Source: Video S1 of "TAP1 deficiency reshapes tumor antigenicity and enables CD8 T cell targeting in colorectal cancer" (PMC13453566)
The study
The authors ask how CD8 T cells from human colorectal tumours respond to cancer cells with or without TAP1, a transporter used in antigen presentation. They use SW480 colorectal cancer cells, wild-type or TAP1 knockout, in flat culture and as 3D spheroids.

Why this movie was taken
It shows a wild-type SW480 spheroid, grown with collagen-I and treated with IFN-γ on day 3, then co-cultured from day 5 with 91AE, a CD8 T cell clone from a patient's TAP1-negative tumour, at 5 T cells per tumour cell. Single panel: grey is transmitted light; red is Cytolight dye, loaded into the T cells before they were added; green is NucView 488, a caspase-3/7 substrate reporting apoptosis. Imaged every hour for 48 h (day 5 to day 7) on a Cell Discoverer 7. Scale bar 200 µm.

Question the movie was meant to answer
Where do the T cells go relative to the spheroid, does its shape change, and does caspase signal appear, when and where?

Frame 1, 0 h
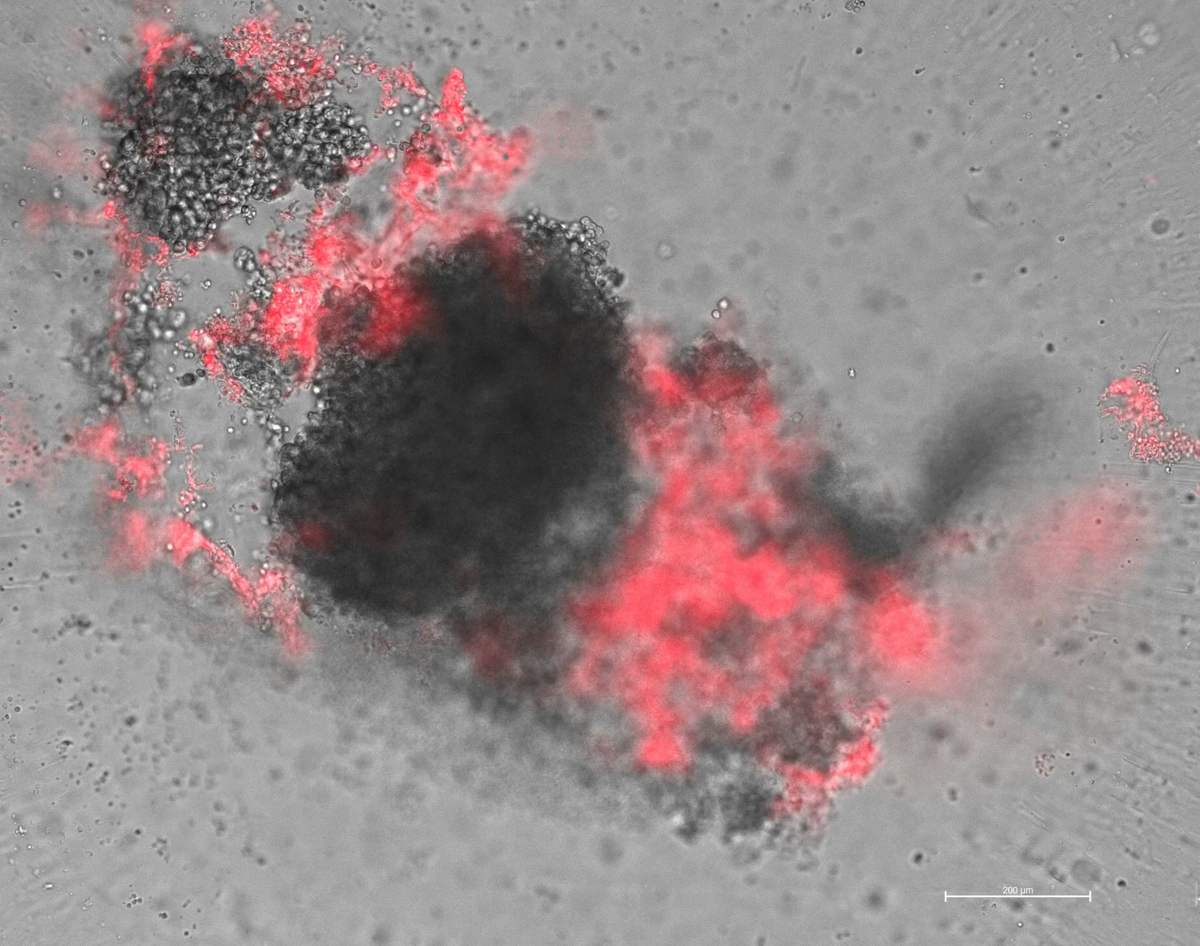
The system pairs a colorectal tumour spheroid with CD8 T cells that can kill only what their receptor recognises. Wild-type SW480 cells use TAP1 to carry cytosolic peptides into the ER for loading onto HLA class I, and IFN-γ generally raises both TAP and class I. A CD8 cell that finds its peptide normally forms a synapse and releases perforin and granzymes, which activate caspase-3/7 in the target; NucView then lights up its nucleus. Because 91AE came from a TAP1-negative tumour, its antigen may be displayed poorly, or not at all, by TAP1-competent cells, so this co-culture tests whether contact leads to infiltration and death.

At the start, the tumour cells form a mass roughly 500 µm across, so thick that little light passes through, with rounded cells at its rim and looser clusters alongside. The Cytolight-loaded T cells already lie in large clumps against its flanks and among those satellites, with few evident over the dark core. The clumps could reflect settling after addition or T cells adhering to one another, so they do not yet show antigen recognition. No NucView signal is visible, so there is no detectable caspase-3/7 activity yet, though the opaque core could conceal some.

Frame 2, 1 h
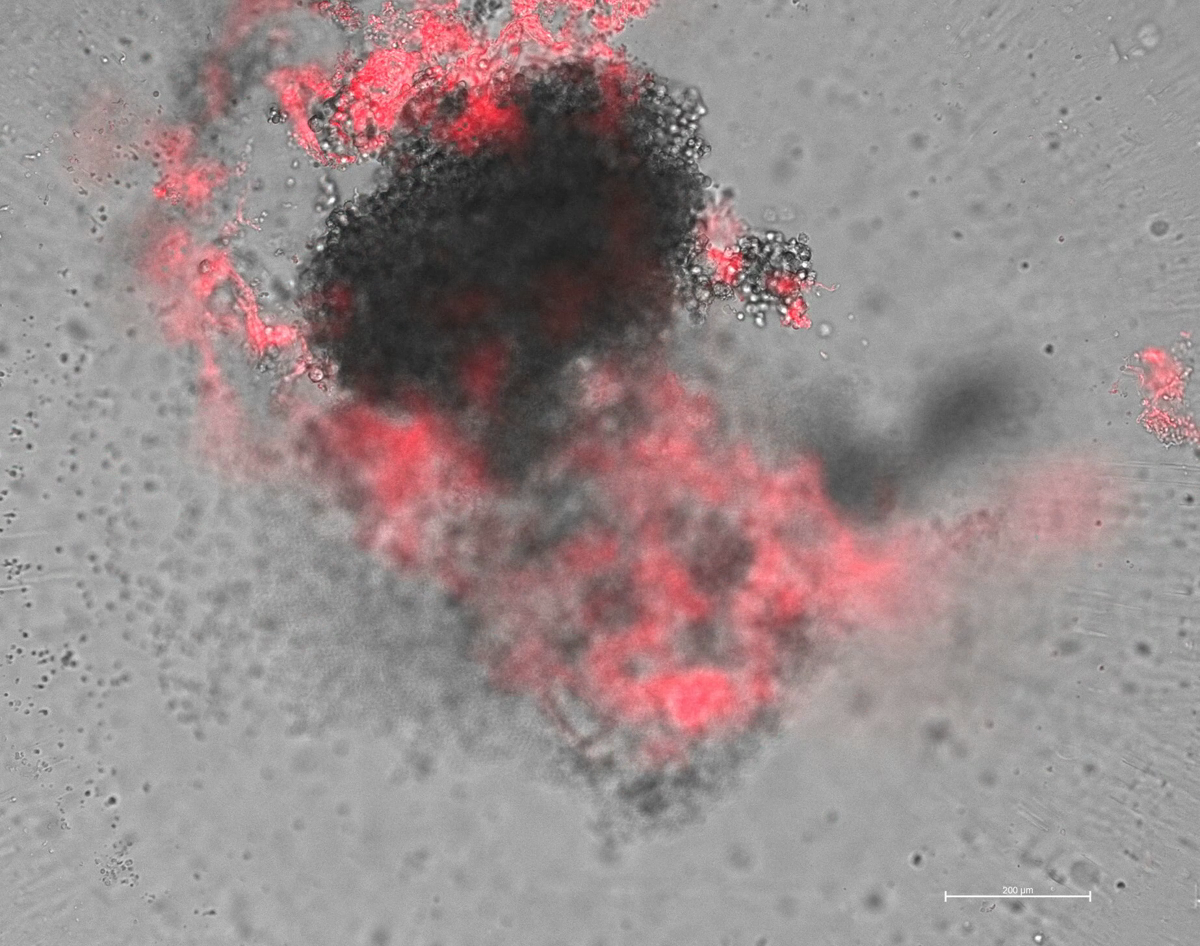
The tumour spheroid and its attached T cell clumps are still rearranging as a loose assembly. In one hour the dense mass has shifted roughly 250 µm and probably turned, while the separate T cell cluster off to the side has barely moved, so this is not simply a shift of the field. SW480 cells cannot crawl that far in an hour, so the spheroid was probably carried by settling or flow in a weakly anchored gel. Pulling by the adherent T cell clumps is possible but not shown.

The T cells remain in contact with the tumour, now banked along two opposite flanks and within a small satellite of rounded tumour cells. Faint Cytolight patches now overlap the dark core, but T cells lying above or beneath it would look the same, so this is not yet evidence of infiltration. The core remains dense and no NucView signal is visible, so contact has not yet produced detectable apoptosis.

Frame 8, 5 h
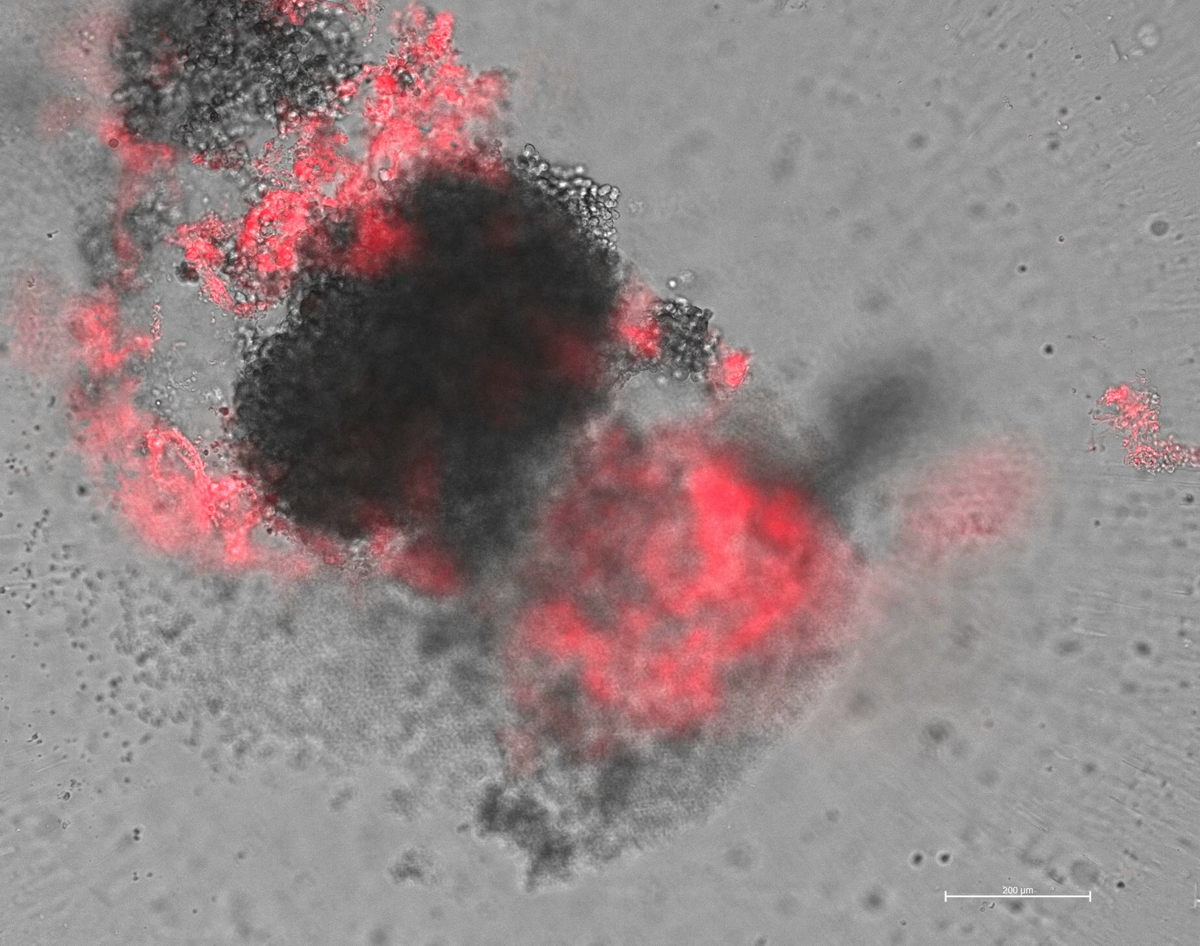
The T cells are gathering with one another more clearly than they are entering the tumour. The broad, patchy Cytolight-positive sheet beside the spheroid has drawn into a denser, rounded aggregate, and its links to neighbouring T cell patches have thinned or parted. In mouse tumours and cultures, activated CD8 T cells cluster through LFA-1 and ICAM-1 (PMC6143661), which could explain this; tension in the collagen, or the sheet tilting, are alternatives.

The spheroid keeps roughly its size and dense core, with rounded SW480 cells still intact along its rim. It first turned by about 15°, turned back, then drifted about 175 µm along with its attached T cells, bringing the smaller tumour mass seen at the start back into view. That reversal supports passive carriage over directed pulling by T cells. Dim, blurred Cytolight patches over the core have not clearly increased, so infiltration remains unproven. No NucView signal is visible after 5 h of contact, so any killing here is slow, absent or hidden in the opaque core.

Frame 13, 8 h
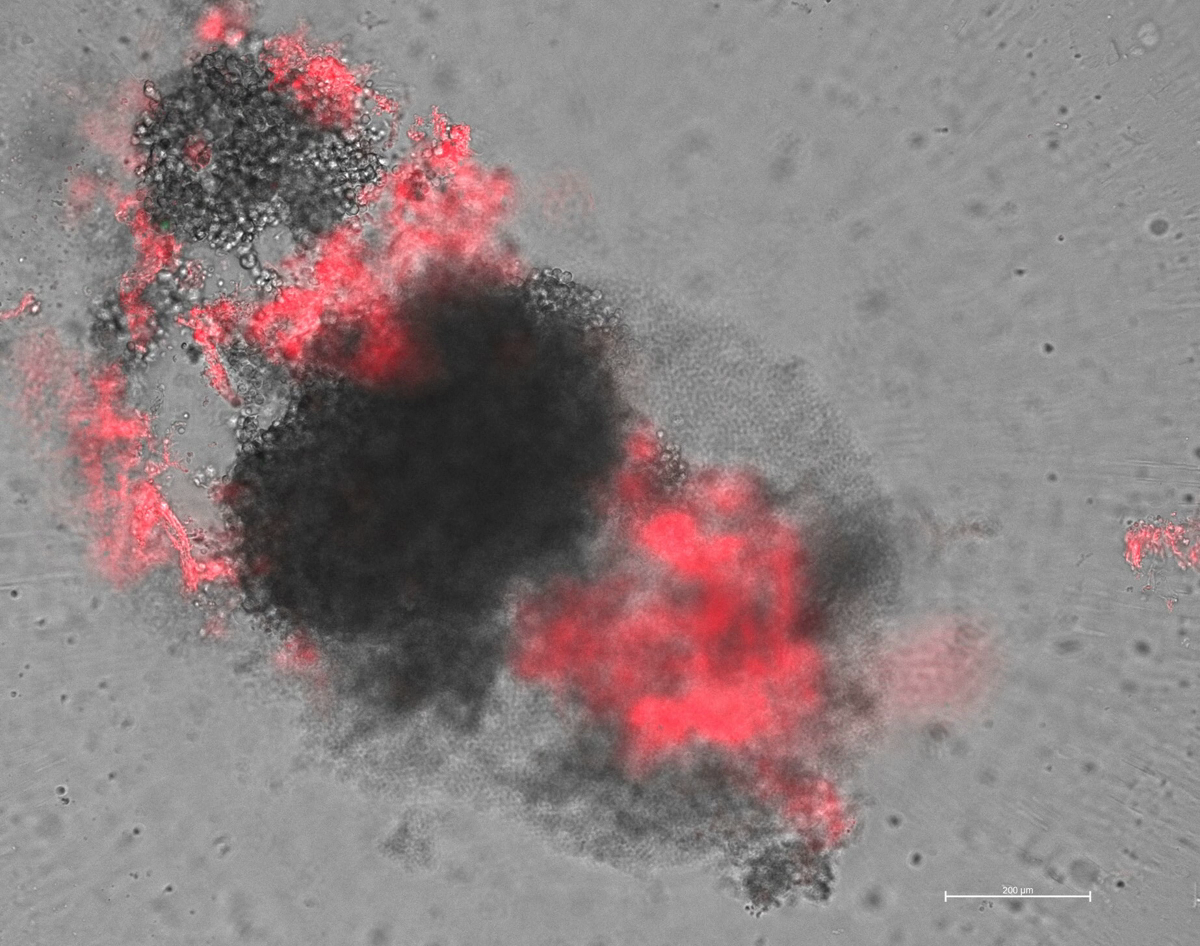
The T cells are packing more tightly against the tumour's flank, still without convincing entry. Their large aggregate keeps about the same footprint but becomes more lobed and brighter in Cytolight, as denser or better-focused packing would. Most of the approach comes in the last hour, when the spheroid shifts roughly 125 µm and presses against it while the aggregate moves about 85 µm. T cell adhesion or collagen tension could be drawing them together, but passive tilting or settling would bring the same contact.

The dim Cytolight patches over the core have mostly faded, as have those along its nearer edge. This weakens the case for infiltration: T cells lying above or below a turning spheroid would disappear like this, although labelled cells inside it could also be hidden.

The spheroid stays dense, with intact rounded SW480 cells at its rim. The first NucView-positive object appears at 7 h and is still there at 8 h: one cell-sized spot at the edge of the smaller tumour mass, beside T cells. It marks an isolated caspase-3/7-active cell, either tumour or T cell, rather than widespread killing.

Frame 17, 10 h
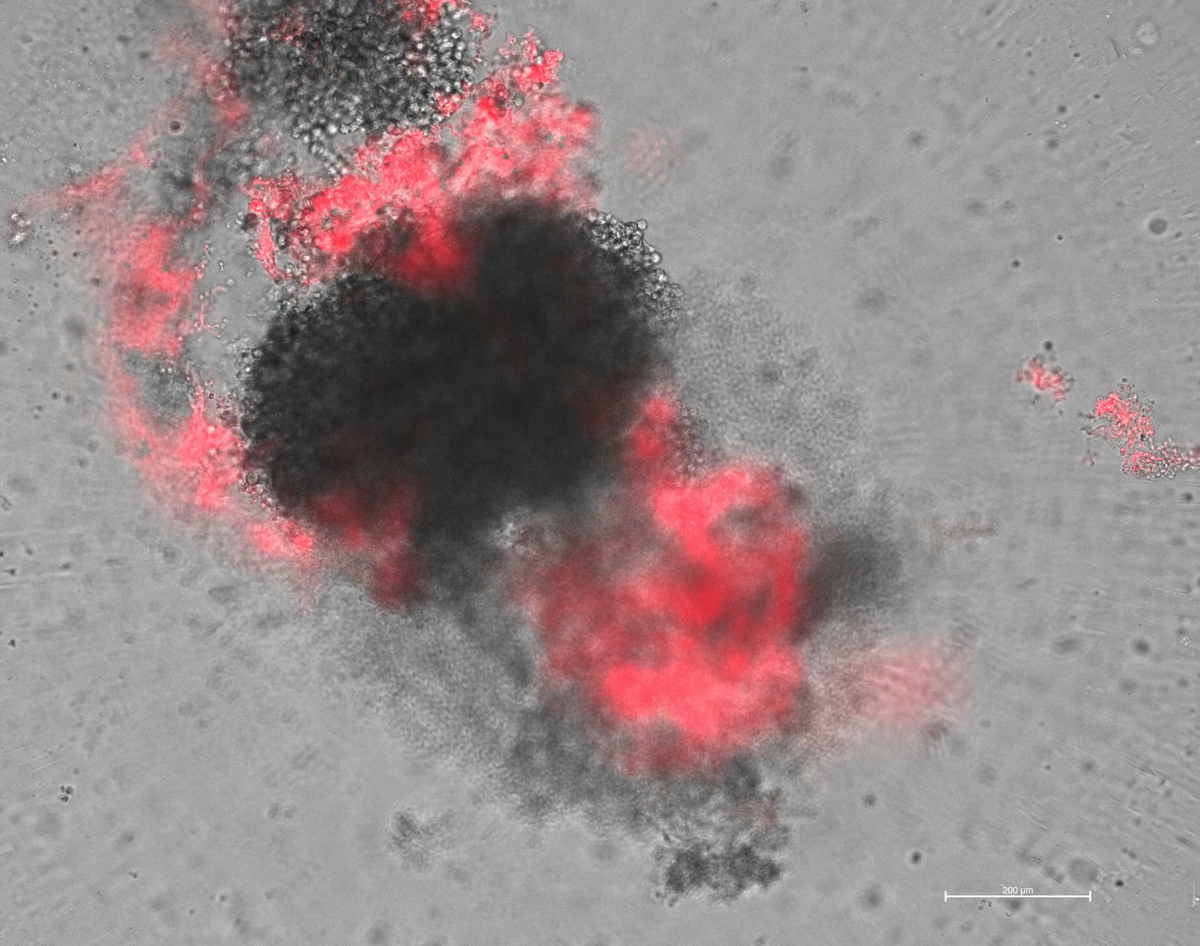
The T cells are wrapping more of the tumour's outer edge without clear entry, largely because the assembly is rolling. The loose T cell band beside the spheroid now reaches its margin and curves underneath it. Blurred Cytolight patches return over the core's border farthest from the smaller tumour mass, as that border recedes. Their return after fading at 8 h fits labelled cells turning into view better than steady infiltration, though shallow entry cannot be excluded.

The spheroid shifts roughly 120 µm and the smaller mass more, while the large T cell aggregate moves only about 50 µm. A distant T cell cluster also moves over 100 µm in the first hour with no visible link to the tumour, favouring flow or gel movement over T cell pulling.

The core keeps its roughly 550 by 400 µm outline and stays dense, with intact rounded rim cells. The NucView spot dims but persists at 9 h among Cytolight-labelled cells, so it may be a dying T cell. Widespread caspase-3/7 activity is still absent.

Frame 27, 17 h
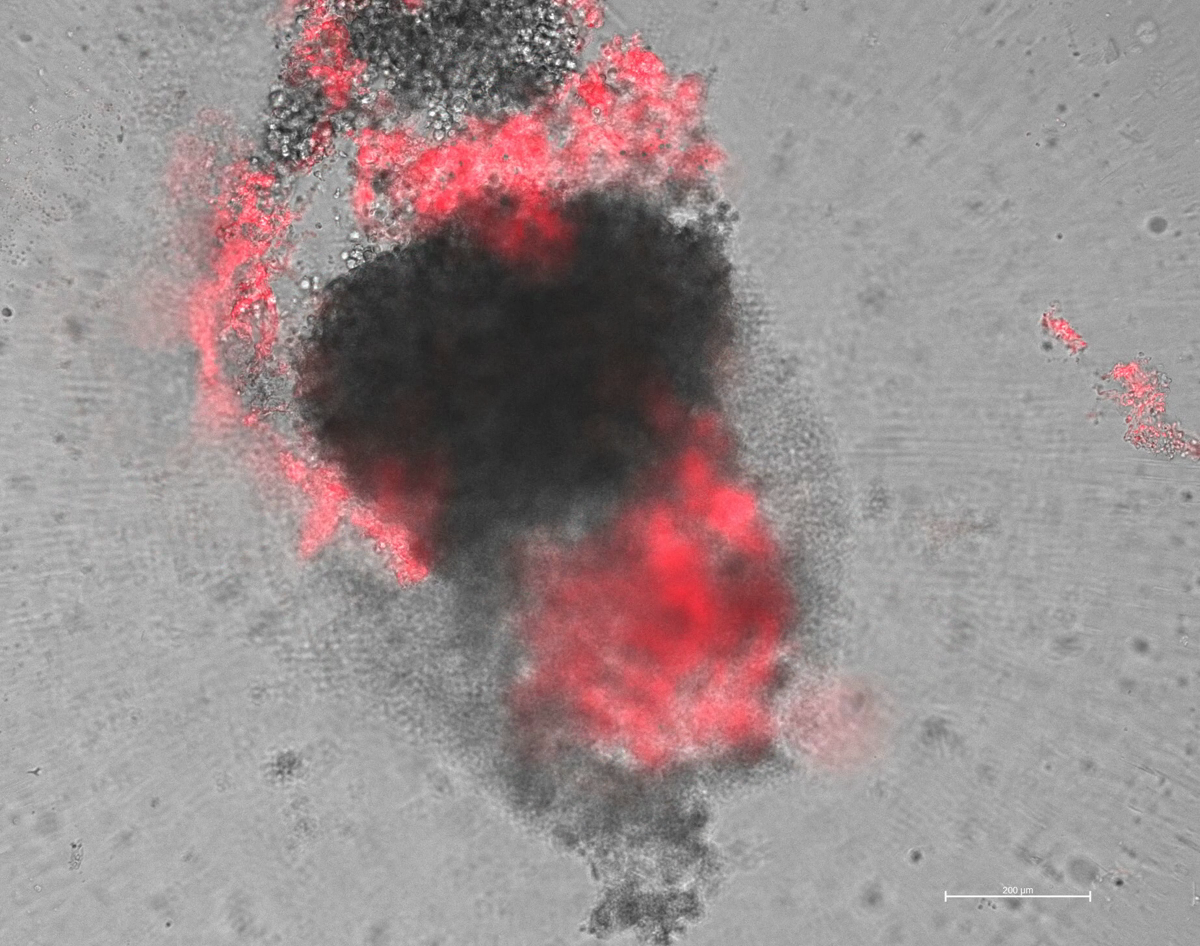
The T cell aggregate and the tumour masses now behave as one mechanically linked assembly. For about six hours they change little in position; then, in the last hour, the whole assembly pivots by about 20° around the aggregate. The smaller tumour mass swings roughly 250 µm and the spheroid over 100 µm, while the debris-like tail beyond the aggregate swings the opposite way. The distant T cell cluster hardly moves. Cell adhesion or shared collagen probably holds the parts together, while flow or gel release probably turns them.

The T cells' neck of contact with the spheroid has broadened, which could be growing adhesion or a changed viewing angle. The outer T cell band has thinned to a strand, with loose rounded cells between it and the tumour. Cytolight over the core stays at its borders, without steady inward progress.

At about 13 to 15 h one rounded cell within the T cell strand beside the smaller mass lights up clearly with NucView, then is lost as the assembly turns. It is caspase-3/7-active, but whether it is a dying T cell or a detached tumour cell is unclear. The spheroid itself stays dense without NucView, so 17 h of contact has produced isolated death and no detectable wave of apoptosis.

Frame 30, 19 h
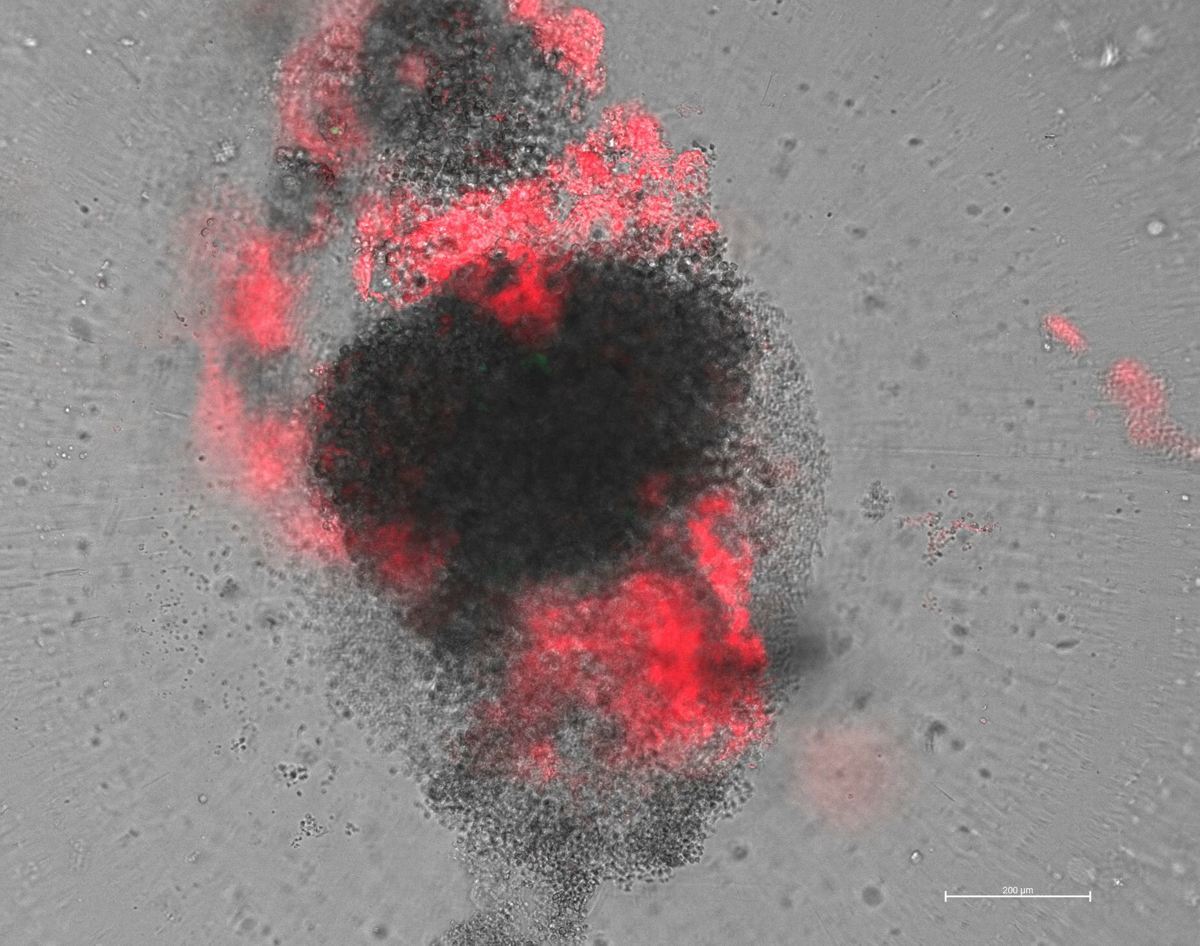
Caspase-3/7 activity is now detectable over the main spheroid for the first time, but in only a few spots. A faint NucView patch lies roughly 40 µm beyond the tip of the T cell wedge that overlaps the tumour's edge. Its position fits early contact killing, but a dying T cell or spontaneous tumour cell death is equally possible. It is not visible at 18 h, and because the dense mass comes into much sharper focus in the last hour, it may have been revealed rather than newly started. Another point in the T cell band beside the smaller mass is faint at 18 h and clearer now, so it is probably the isolated dying cell already present there.

The same caution applies to the small Cytolight specks now resolved over the spheroid's outer zone: they suggest T cells scattered on the surface or shallowly within it, while the core still shows none. The spheroid moves about 80 µm in the last hour with its attached T cells and smaller mass, and stays dense. The "debris-like" tail now resolves into rounded cells, continuous with a loose fringe already blurred at 17 h, so it is not evidence of new break-up.

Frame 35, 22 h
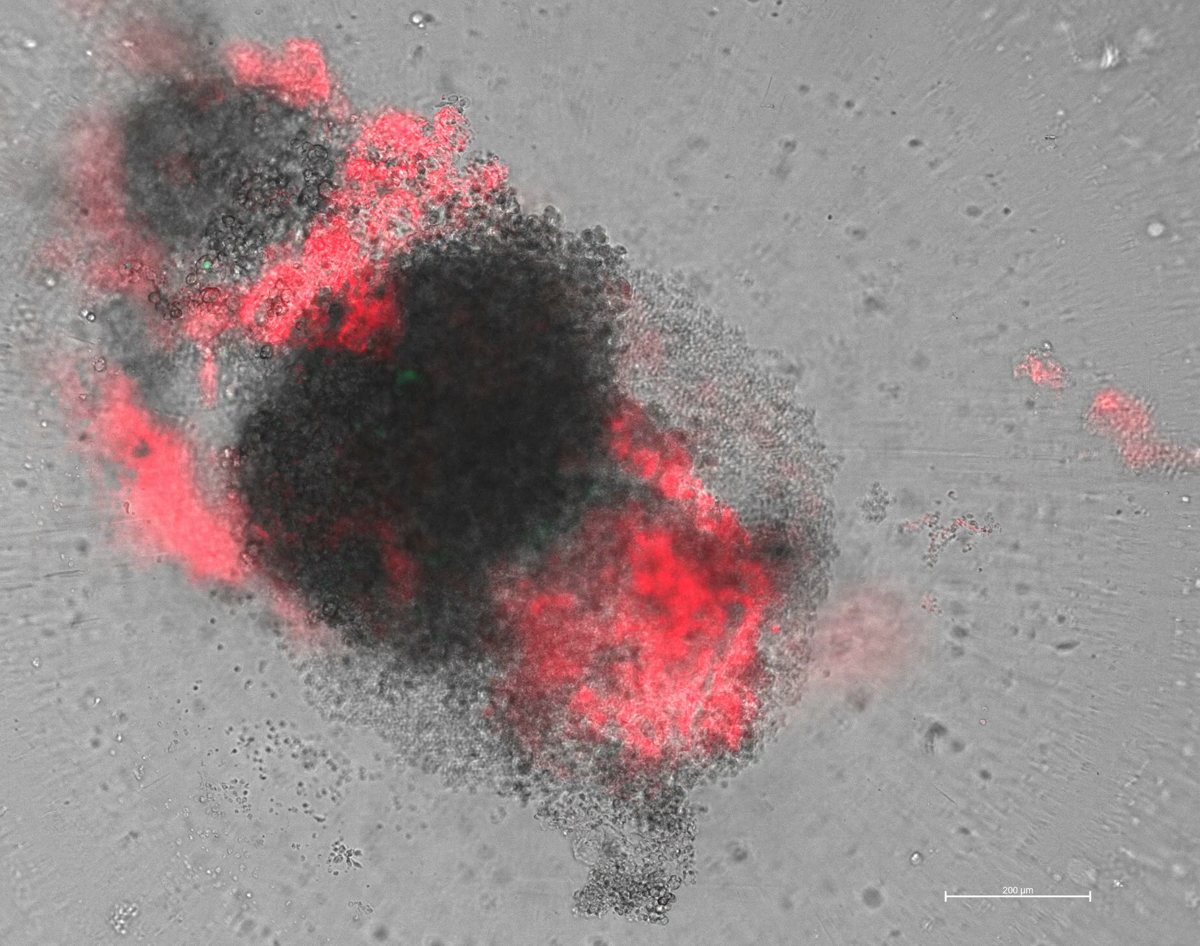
Caspase-3/7 activity persists beside the T cell wedge and may be starting at a second contact zone. The NucView patch off the wedge's tip, flagged as uncertain at 19 h, appears in every frame since and travels with the turning spheroid, so it marks cells held in or on the tumour. It shows no Cytolight, which favours dying SW480 cells, though a T cell masked by dense tissue is possible. The wedge gains no clear ground on it. At 22 h a faint, diffuse NucView haze also appears where the large T cell aggregate meets the spheroid; contact killing could cause this, but so could rotation exposing older death. The point beside the smaller mass also persists.

The assembly pivots again, mostly after 20 h, swinging the smaller mass roughly 350 µm while the large aggregate stays near the pivot. The side T cell band gathers into a compact clump against the spheroid's flank, through T cell cohesion or tilting. The core stays dense, so apoptosis remains focal.

